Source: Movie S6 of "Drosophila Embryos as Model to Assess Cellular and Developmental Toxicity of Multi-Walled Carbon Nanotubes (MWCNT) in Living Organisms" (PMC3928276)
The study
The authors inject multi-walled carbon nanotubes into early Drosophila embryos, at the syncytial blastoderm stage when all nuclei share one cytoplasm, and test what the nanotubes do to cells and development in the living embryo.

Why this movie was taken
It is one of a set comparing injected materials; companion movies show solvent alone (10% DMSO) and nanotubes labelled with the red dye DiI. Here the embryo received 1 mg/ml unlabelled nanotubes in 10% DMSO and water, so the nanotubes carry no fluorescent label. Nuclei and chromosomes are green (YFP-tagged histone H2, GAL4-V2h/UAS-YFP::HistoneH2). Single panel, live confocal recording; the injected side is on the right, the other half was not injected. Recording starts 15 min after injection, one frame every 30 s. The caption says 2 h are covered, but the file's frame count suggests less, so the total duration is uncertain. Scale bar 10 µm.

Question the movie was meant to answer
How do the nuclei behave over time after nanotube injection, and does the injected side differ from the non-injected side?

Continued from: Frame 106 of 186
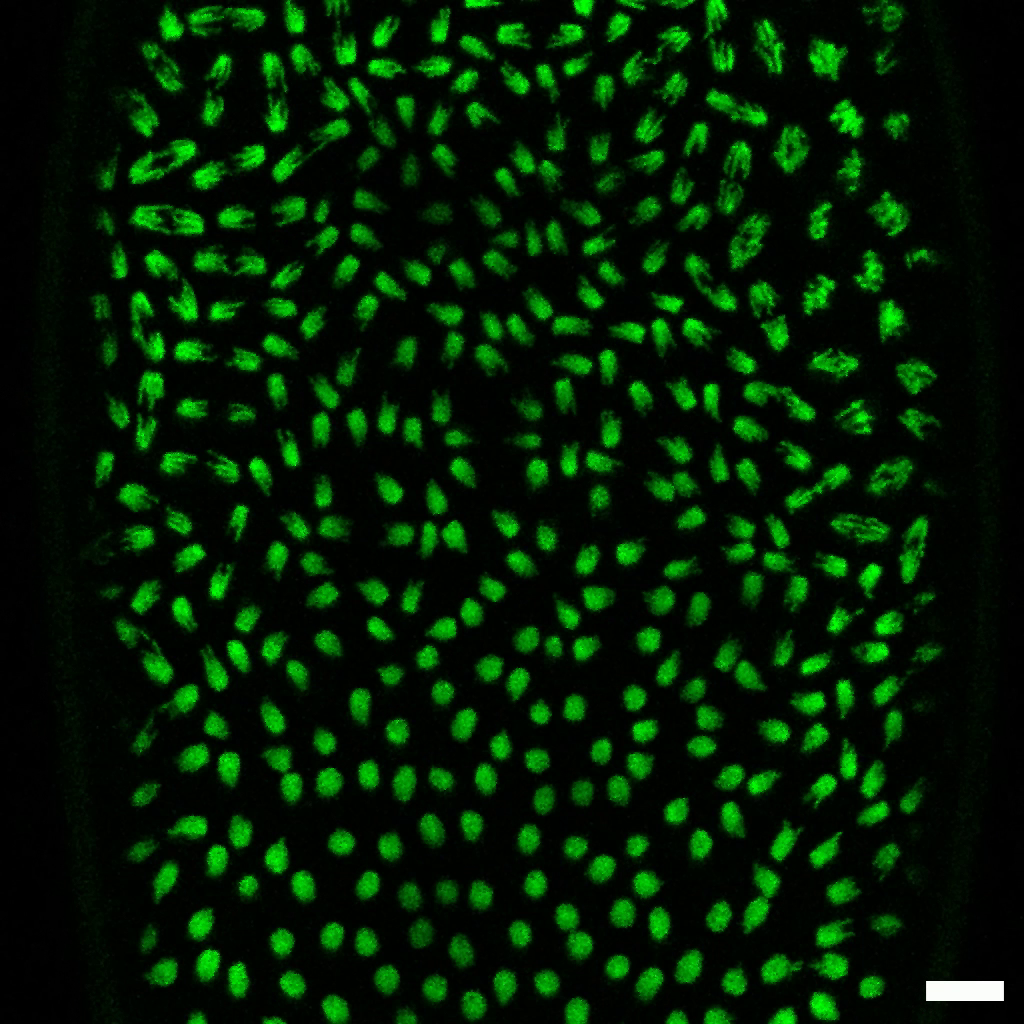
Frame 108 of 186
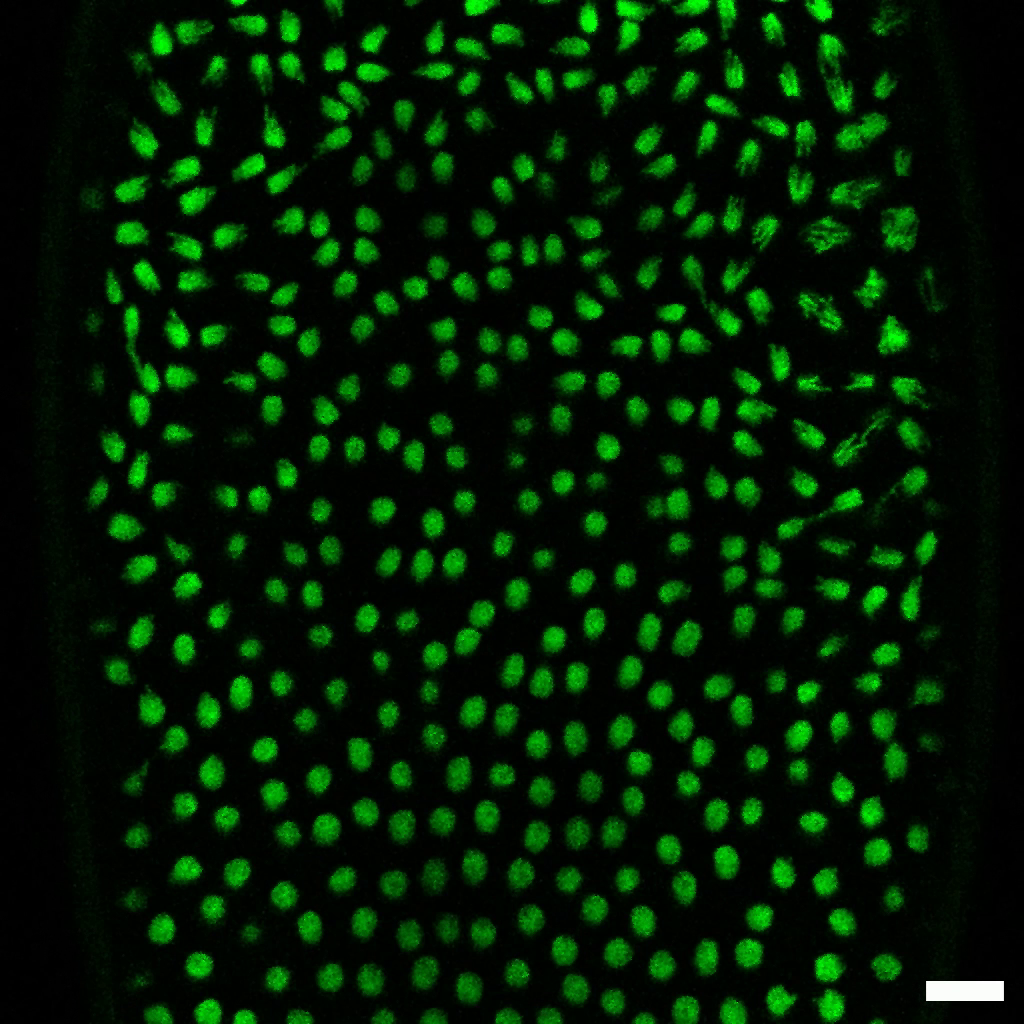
The nuclei of the non-injected flank and midline have passed from anaphase into telophase, while the leading end begins interphase. Over about 30 s the H2-YFP combs draw in their arms and become ovals. The most advanced nuclei are rounder and dimmer, probably decondensing inside re-formed envelopes.

The injected flank is catching up. Many of its late plates have opened or separated, but a few near the far end remain plate-like or in early anaphase while their counterparts opposite are in telophase. The delay persists without general arrest; toxicity and an oblique wave remain possible.

Thin chromatin threads still join some sisters, including one long pair on the non-injected flank and several on the injected half. Their excess there partly reflects its later phase, so whether they resolve matters.

The array flows about 5 µm toward the leading end but only 1–2 µm at the far end, again following anaphase. Several central nuclei fade, probably partly by moving below focus.

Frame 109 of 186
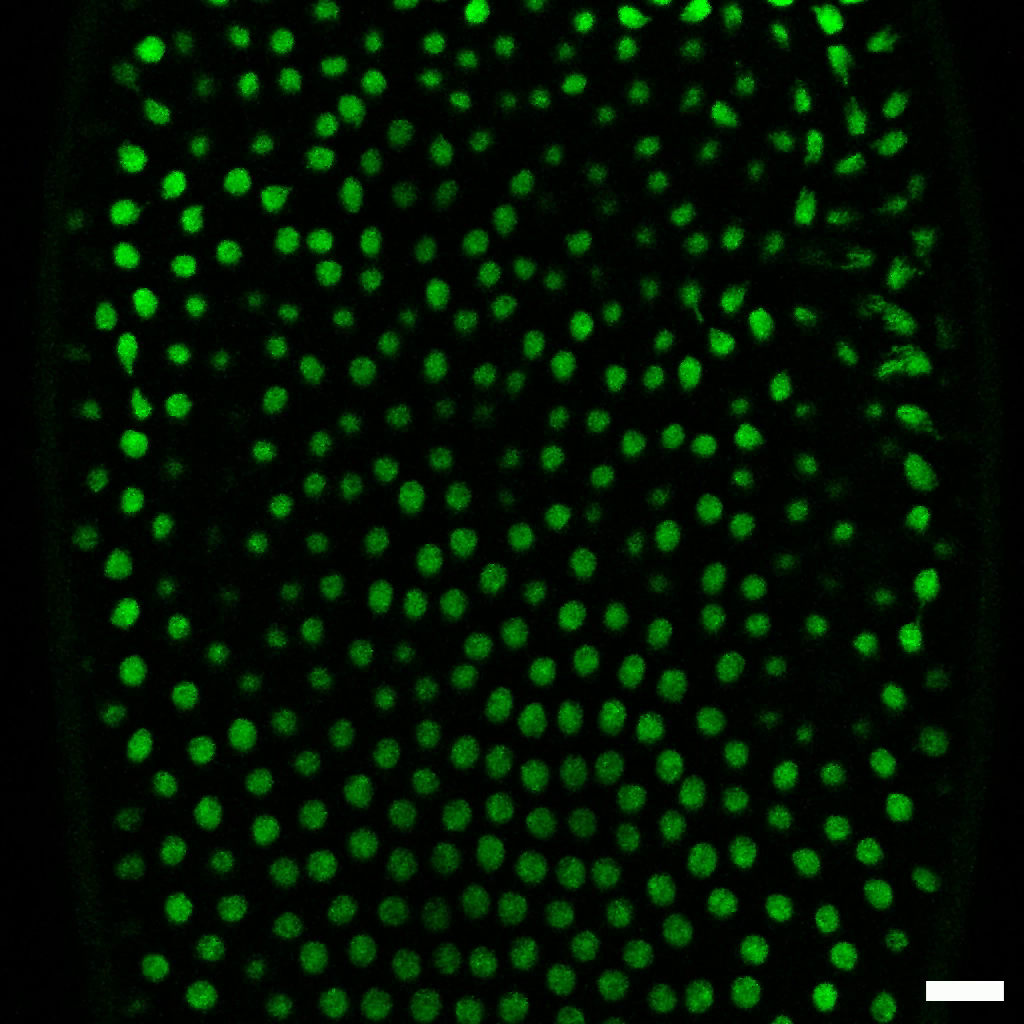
The last injected-flank nuclei have now entered anaphase, while nearly everyone else finishes telophase and begins interphase 14. The ragged plates near the far end have opened into H2-YFP combs, so that lag ends in division rather than arrest. Opposite them, the nuclei are already smooth ovals, still one mitotic step ahead.

Most linking strands are gone. The long pair on the non-injected flank has pulled apart into two facing tails. On the injected half, one long link is no longer visible, but its nuclei have dimmed, so resolution is uncertain; a pair at the outer edge still keeps a thin strand. Persistent bridging is therefore not general.

Many nuclei fade abruptly within 30 s, in patches inside both flanks and more broadly on the injected side, while neighbours stay bright. They have probably dipped below focus as the cortex moves after mitosis, since decondensation alone should be less patchy. Nuclear fallout is possible if they fail to return. Flow now reaches the far end, about 3 µm against 4–5 µm at the leading end.

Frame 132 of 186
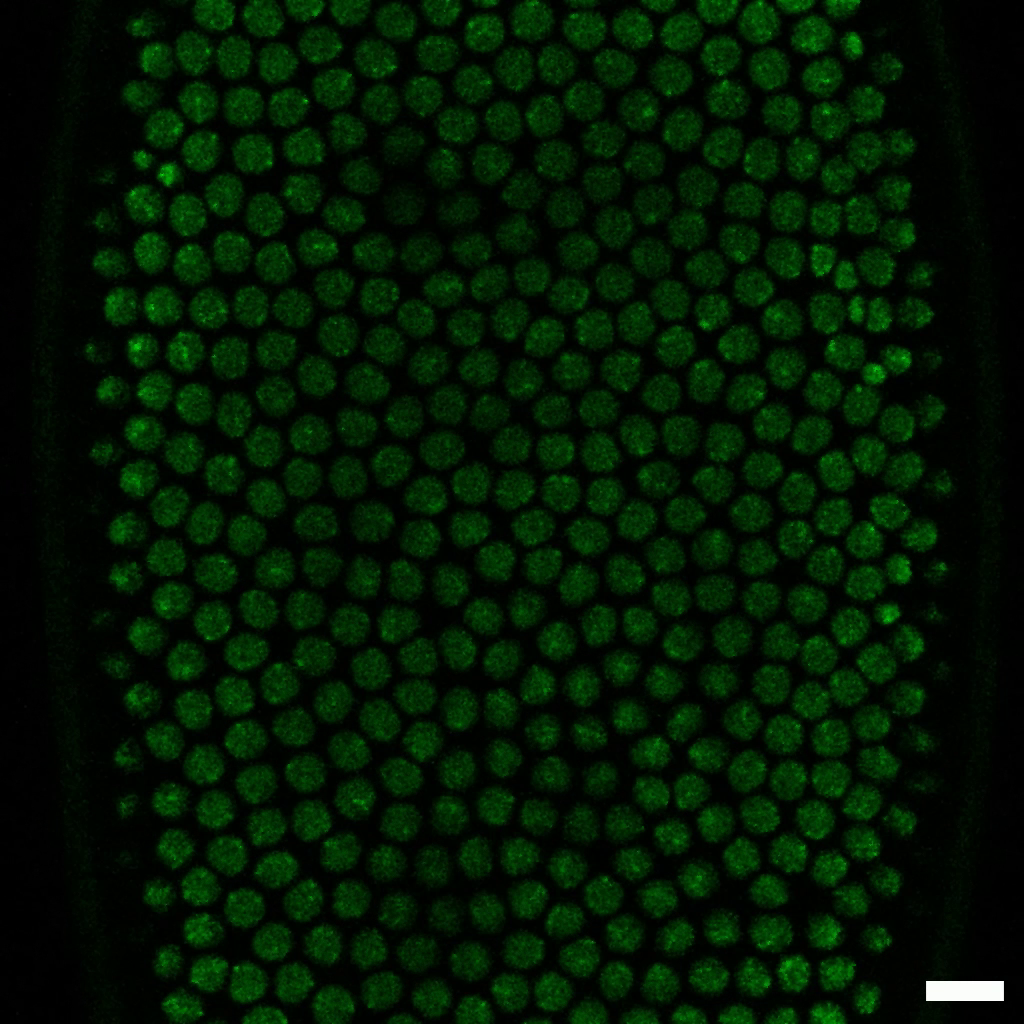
The nuclei rebuild and settle into a crowded interphase, probably cycle 14. H2-YFP masses of about 3.5 µm swell to smooth, dim discs of about 5 µm within roughly six minutes, then change little. Their centres sit about 6 µm apart, as expected after the thirteenth division. No prophase appears; normally a long S phase and loss of Cdc25 now pause the cycle as zygotic transcription rises and cellularization begins. The fine puncta may be heterochromatin.

The patches that had faded, widest on the injected side, empty further and then refill within minutes. Those nuclei had mostly dipped below focus, so mass fallout is ruled out.

Some daughters fail to swell. On the injected flank, several pairs stay small and bright, mostly where anaphase came late; the strand-linked outer pair visibly shrinks, resembling damage-triggered rejection. The other flank has fewer, including one pair. This is the clearest asymmetry yet, consistent with mild nanotube harm, but injection or DMSO could also cause it.

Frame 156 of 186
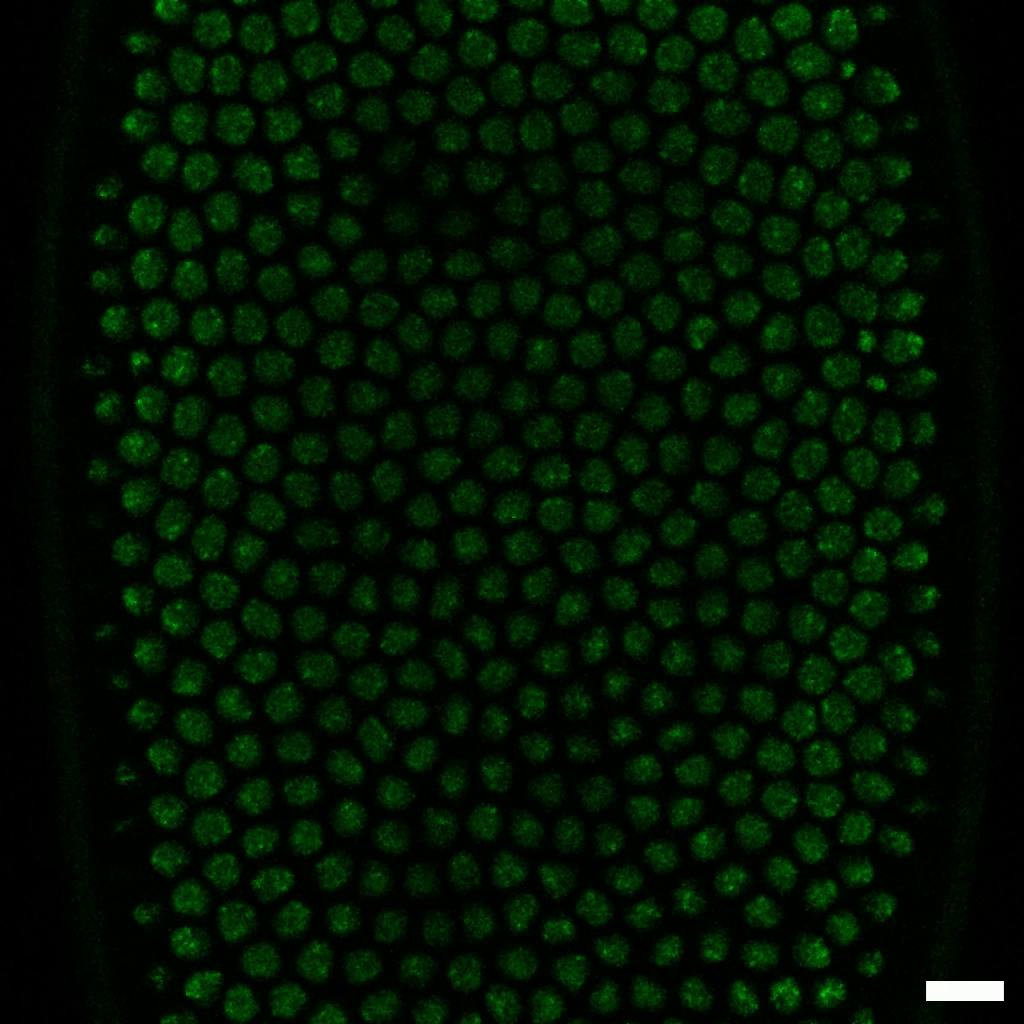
The nuclei stay in interphase for another 10 minutes, about 21 minutes after the last anaphase. This already exceeds the previous full cycle without prophase, which supports the cycle 14 pause. The nuclei are changing shape instead: H2-YFP discs along the midline and toward one end shrink gradually from about 5 to 4 µm, become less round, and gain brighter puncta. In cycle 14, microtubules and the lamina protein Kugelkern normally lengthen nuclei perpendicular to the surface during cellularization, while heterochromatin gathers apically. Cross-sections of elongating nuclei probably explain this, but a focal plane grazing their tips would look similar; membranes are unlabelled.

The failed daughters are disappearing. On the injected flank, several small, bright nuclei, including the strand-linked pair, shrink to dots or leave the focal plane while neighbours remain; a pair on the opposite flank also vanishes. This favours selective nuclear fallout over recovery. More are affected on the injected side, but the surrounding array stays well ordered, so damage looks local and its cause remains unresolved.

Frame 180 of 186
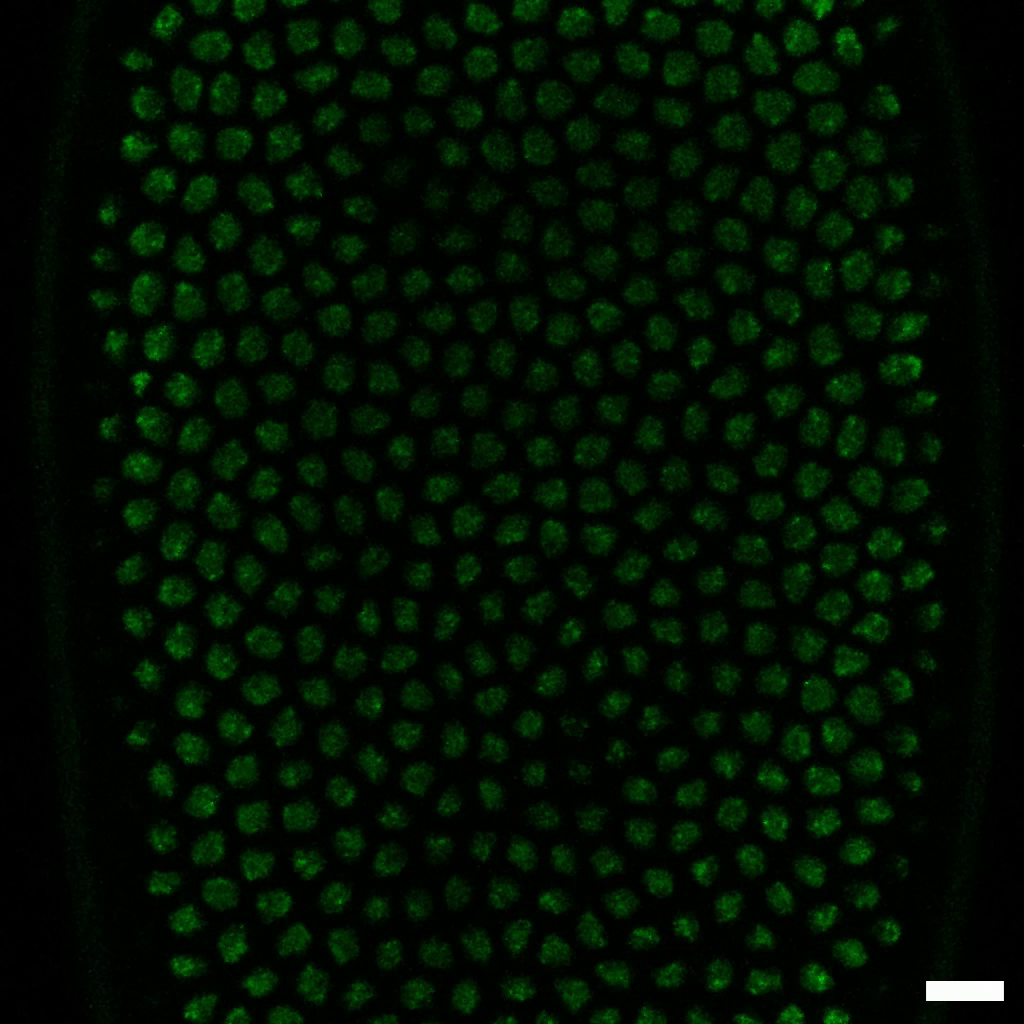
The nuclei remain paused in interphase, about 31 minutes after their last anaphase and with no sign of chromosome threads, so the cycle 14 arrest still holds. Their remodelling continues slowly: many H2-YFP cross-sections, especially in the midline and toward one end, shrink a little further, from about 4 to 3.5–4 µm, and become more angular and mottled. This fits nuclei lengthening inward while furrows grow between them, although depth and membranes are not shown. A few central nuclei fade to faint, speckled profiles, probably because the focal plane grazes their tips.

The last small, bright remnants on the injected flank, about three of them, leave the focal plane while their normal neighbours stay, which further supports selective fallout. A similar small nucleus persists on the non-injected flank, so such defects are not unique to the injected side. The array drifts about 2–3 µm along the axis, but neighbours keep their order and no gap spreads, so any nanotube damage looks local and leaves the blastoderm intact.

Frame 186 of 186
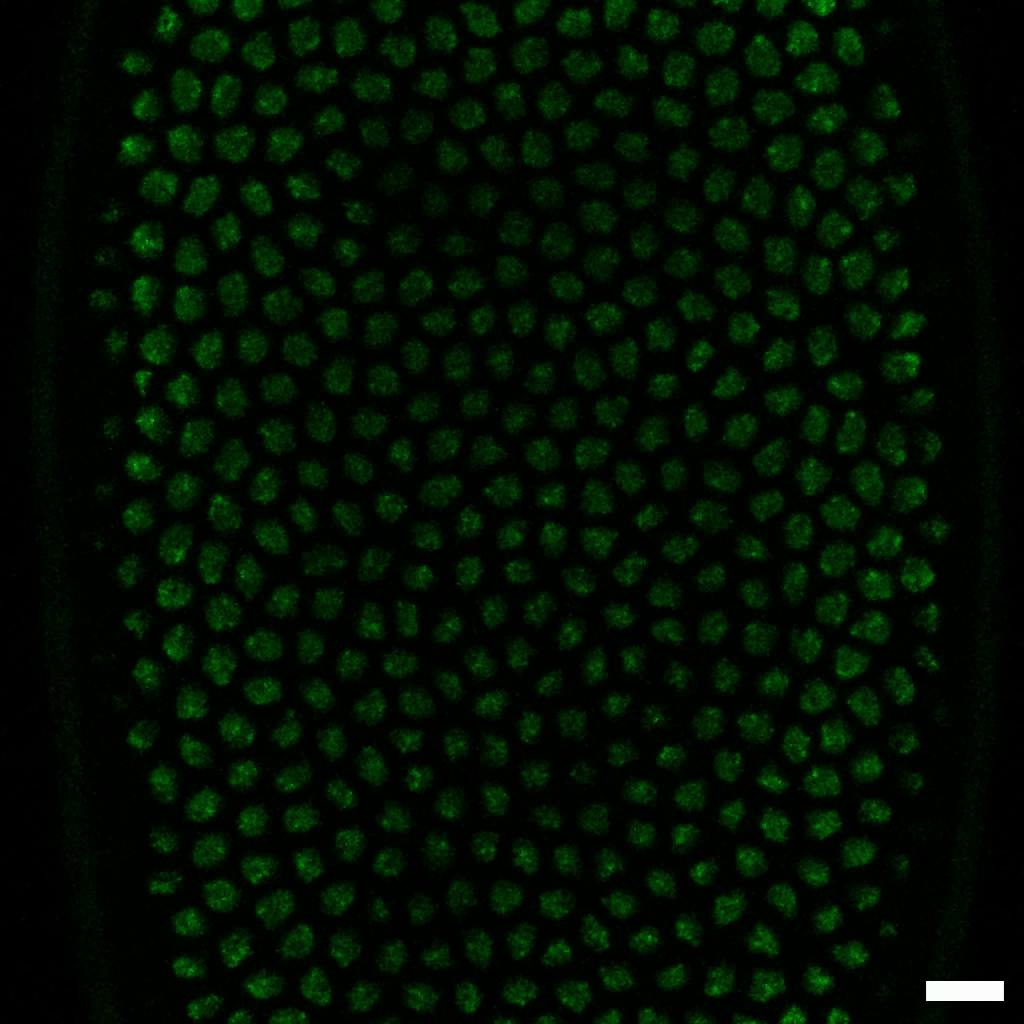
The nuclei stay in the cycle 14 pause, about 34 minutes after their last anaphase, and change little over these final two to three minutes. H2-YFP remains mottled with small puncta and forms no chromosome threads, and the array drifts by less than about 1 µm. Some central nuclei that had faded to speckled profiles are clearer again while a few others stay faint, so most were probably shifting through the focal plane, not being lost. This fits slow elongation and cellularization, though depth and membranes remain unseen.

The small nucleus on the non-injected flank persists, slightly narrower, and no new fallout stands out on the injected side. Overall, both halves completed the observed divisions and reached the pause. The injected side divided late in the last rounds and lost more daughters. The companion recording of solvent alone shows the same pattern more mildly, with the last anaphases and a few shrinking bright daughters on its injected flank. Injection, DMSO or an oblique mitotic wave therefore suffice as explanations, and a specific nanotube effect is not shown.

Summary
The syncytial blastoderm multiplies nuclei in a shared cytoplasm. Cdk1 normally drives each mitosis and APC/C ends it, and H2-YFP reports the resulting chromatin changes. Four anaphases occur at about 18, 28, 40 and 58 minutes after injection, probably mitoses 10–13 (every sixth frame of the file is a repeat, so the recording lasts about 77 minutes if images are 30 s apart). Each crosses the embryo as a graded wave, and the nuclei roughly double each time.

Between divisions, chromatin decondenses and nuclei swell, then threads reappear. Cycles lengthen from about 10 to 12–13 to 18 minutes, as expected when Chk1 slows Cdk1 activation. After every mitosis, the array flows toward the wave-leading end, then recoils.

After the last division, nuclei form a crowded array and stay in interphase for about 34 minutes, to about 92 minutes after injection, consistent with the cycle 14 pause. Their cross-sections shrink and become mottled, probably as they elongate during cellularization, though membranes and depth are unseen. A few abnormal nuclei disappear from the surface along the way, while the array stays ordered.

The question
The movie answers this partly. It clearly shows that nuclei on both halves complete four anaphases and reach the pause, so injection does not generally arrest them. Early on the halves look much alike, although the injected half near the far end splits about 30 s late already at frame 31. The injected flank later lags by about 30–60 s, modestly in frames 55–62 and clearly in frames 99–109, though both flanks lagged similarly at entry in frame 96. It also loses more nuclei: one sister pair during frames 72–96, then several small daughters during frames 132–180. The non-injected flank has fewer such defects.

The companion recordings weaken a nanotube explanation. With solvent alone, the injected flank also finishes the last anaphase late, with lingering strands and a few small daughters that shrink. With labelled nanotubes, both flanks trail the midline and the array stays even. One embryo each cannot measure a small effect, but injection, DMSO or an oblique wave could produce the asymmetry seen here.

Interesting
1. The nuclear array flows about 6–20 µm along the axis around late mitosis, then partly returns. Similar collective movements follow anaphase in other embryos (PMC3813724). In later rounds the leading end moves several times farther than the far end, so rigid sliding cannot explain it alone. Spindle pushing and recoil of an elastic actin cortex could; I am confident of the movement, less of its cause. Labelled cortex and yolk, plus drugs against actomyosin, would test it.

2. Small, bright daughters arise mostly where the last anaphase was late; one strand-linked pair shrinks and vanishes, and the pair lost a cycle earlier were sisters. Paired loss after faulty division occurs without nanotubes in other embryos (PMC13197460). Incomplete replication or poor separation could trigger Chk2-dependent fallout. The association is moderately convincing, the mechanism speculative; tracking daughters in depth with a DNA-damage marker, in Chk2 mutants, would test it.

3. The same end leads the mitotic exits at frames 8, 32, 62 and 105, suggesting a stable timing bias from geometry, temperature or local Cdk1/Chk1 activity. The repeated lead is fairly secure within this field, the cause unknown. Whole-embryo imaging with a Cdk1 sensor, comparing uninjected embryos and different injection sites, would test it.

